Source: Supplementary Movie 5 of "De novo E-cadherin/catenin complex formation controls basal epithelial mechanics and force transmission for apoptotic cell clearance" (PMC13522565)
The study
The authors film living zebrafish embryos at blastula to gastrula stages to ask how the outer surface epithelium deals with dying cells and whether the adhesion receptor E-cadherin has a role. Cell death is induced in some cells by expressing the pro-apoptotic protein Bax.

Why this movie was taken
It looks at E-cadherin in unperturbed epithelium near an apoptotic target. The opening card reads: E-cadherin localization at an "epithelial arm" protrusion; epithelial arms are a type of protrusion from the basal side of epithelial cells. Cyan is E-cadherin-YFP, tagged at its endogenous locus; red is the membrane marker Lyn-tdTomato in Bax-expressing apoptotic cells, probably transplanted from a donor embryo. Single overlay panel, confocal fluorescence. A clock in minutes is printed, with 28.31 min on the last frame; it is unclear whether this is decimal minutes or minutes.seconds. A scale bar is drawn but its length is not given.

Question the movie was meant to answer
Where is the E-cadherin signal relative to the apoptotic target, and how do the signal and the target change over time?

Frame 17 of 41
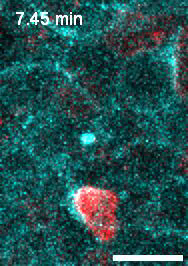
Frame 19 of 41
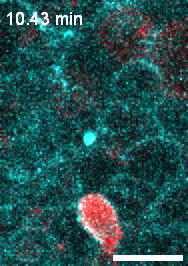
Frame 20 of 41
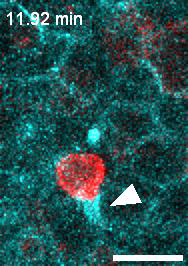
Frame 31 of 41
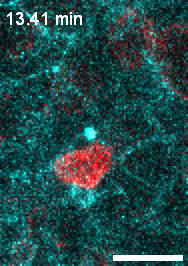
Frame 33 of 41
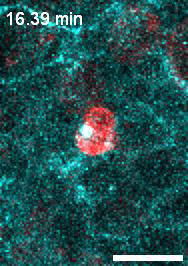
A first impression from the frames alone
The corpse tapers into the stalk, as if pulled at that contact, where a push should flatten or dent it. Seen: at 11.92 min the target narrows toward the YFP stalk and YFP overlaps the narrow end; by 13.41 min the rear is flatter and the stalk is a shorter, split tuft. Known: a compressive tip tends to indent or flatten a soft body, whereas adhesive tension draws it into a cone. Inference: the arm marked by the authors could be under tension here, acting as a trailing adhesive tether while something else moves the corpse, then relaxing or releasing. A cell squeezed between neighbours, or already tapered before the push (it was tapered at 10.43), could look the same.

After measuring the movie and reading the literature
Dying cell's narrow end predates the adhesive stalk
In one dying cell in a fish embryo, the end touching an adhesion-rich arm is narrow, but in all three preceding time points that end was already as narrow with little adhesion signal there, so its shape is not evidence that the arm pulls.

Dying cells in the early zebrafish embryo are moved about by arms that surface epithelial cells extend from their basal side. The authors say these arms push. The first reader saw that one corpse is narrow where it meets an E-cadherin-rich stalk and proposed that the stalk pulls. Direct tests of pulling, by cutting the arm, a tension sensor or a view in depth, cannot be made from this file; shape over time can.

The narrow end is real, in one corpse at one event. At frame 20 (frames 20-30 are one frozen image) the outline is sharpest at the stalk, where E-cadherin is three times background. One time point later the stalk is shorter and split and the end is wider, about 8 instead of 7 um, though still curved. That coincidence is what favours a pull.

Timing speaks against it. In 3 of 3 preceding time points the corpse already had a sharp lower-right end, with E-cadherin there near background and the brightest contact on another flank. For its size the end was slightly narrower then (0.40-0.44 of body diameter) than with the stalk (0.47-0.49), at every threshold tried. A pull should also draw the corpse out, but its aspect ratio is 1.05 when the stalk is most prominent, after about 1.74 and before 1.42 and 1.60. The last frame has an equally narrow end with little E-cadherin. Over 20 frames, sharp places and E-cadherin-rich places do not coincide (mean r 0.01, p 0.45).

The E-cadherin contact lies on the side just moved away from in 9 of 9 measured steps up to frame 31, including the 13.8 um jump, which is not drift. Over the whole movie this falls to 12 of 18, and the contact does not predict the next step. Pushing and passive trailing would both give this, so the movie neither proves the push nor supports the tether. What shaped the corpse is untested.

Supplementary Fig. 1D prints the same sequence, including an earlier panel with the narrow end and E-cadherin on another flank. Its time step (1.09 min) disagrees with the movie's (1.49 min). Main-text figures could not be viewed. Protrusions that draw in dying material are known from Drosophila macrophages. Limits: no depth data, and rotation during the jump could make the matching end a coincidence. None of four other movies offers a comparable stalk. I judge the tether about 8% likely.

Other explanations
1. Adhesive tether under tension (first reader), about 8%. For: narrow end meets the stalk; YFP overlaps it; end widens as the stalk shortens; a fast step comes later (32-33, 8.2 um). Against: narrow pole in 3 of 3 earlier time points; near-round at peak; it becomes longer, not rounder, as the stalk fades (AR 1.05, 1.42, 1.60); the next two steps are slow (2.9 um each).
2. Squeezing between neighbours or blebbing, about 12% as a distinct cause of the frame-20 shape; a possible source of the original pear shape. For: narrow ends with little outside YFP at frames 15, 17-19, 41. Against: the confining cells are not resolved. Untested.
3. Out-of-plane overlap of arm and corpse, about 5%. No z data; small compressed movie. Cannot be excluded for the YFP/red overlap.

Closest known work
PMC13522565 (source, passages opened): same cell and stalk; reports E-cadherin at arms that push, not a taper or pull. PMC7262594 (opened in passages): Drosophila macrophages extend filopods that draw debris back in, so pulling protrusions on dying material are known; differs in cell type, direction and absence of a labelled cadherin stalk in what I read. PMC7612538 (opened by search, no match for tether, pull or protrusion). PMC3728300, PMC4669715 (not opened): molecular tethering receptors. The cited Hoijman 2021 paper was not found. Nothing is left as new: the pull is not supported here.

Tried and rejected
Body elongation at peak stalk: not seen. Sharp poles matching YFP across frames: none (the method does recover the frame-20 stalk). YFP side predicting the next step: mean cosine about 0. Drift for the large step: rejected. Threshold dependence of the widths: checked at three thresholds, conclusion unchanged. Trailing YFP as proof of pushing: rejected, only 12 of 18 overall; the order-permutation p of 5e-5 ignores serial correlation, so I do not rely on it. Background registration in a check failed and was redone; masks in a check clipped frames 17-19 and were replaced in a check. Stalk detachment at frame 32: patches broken and weak, not claimed.

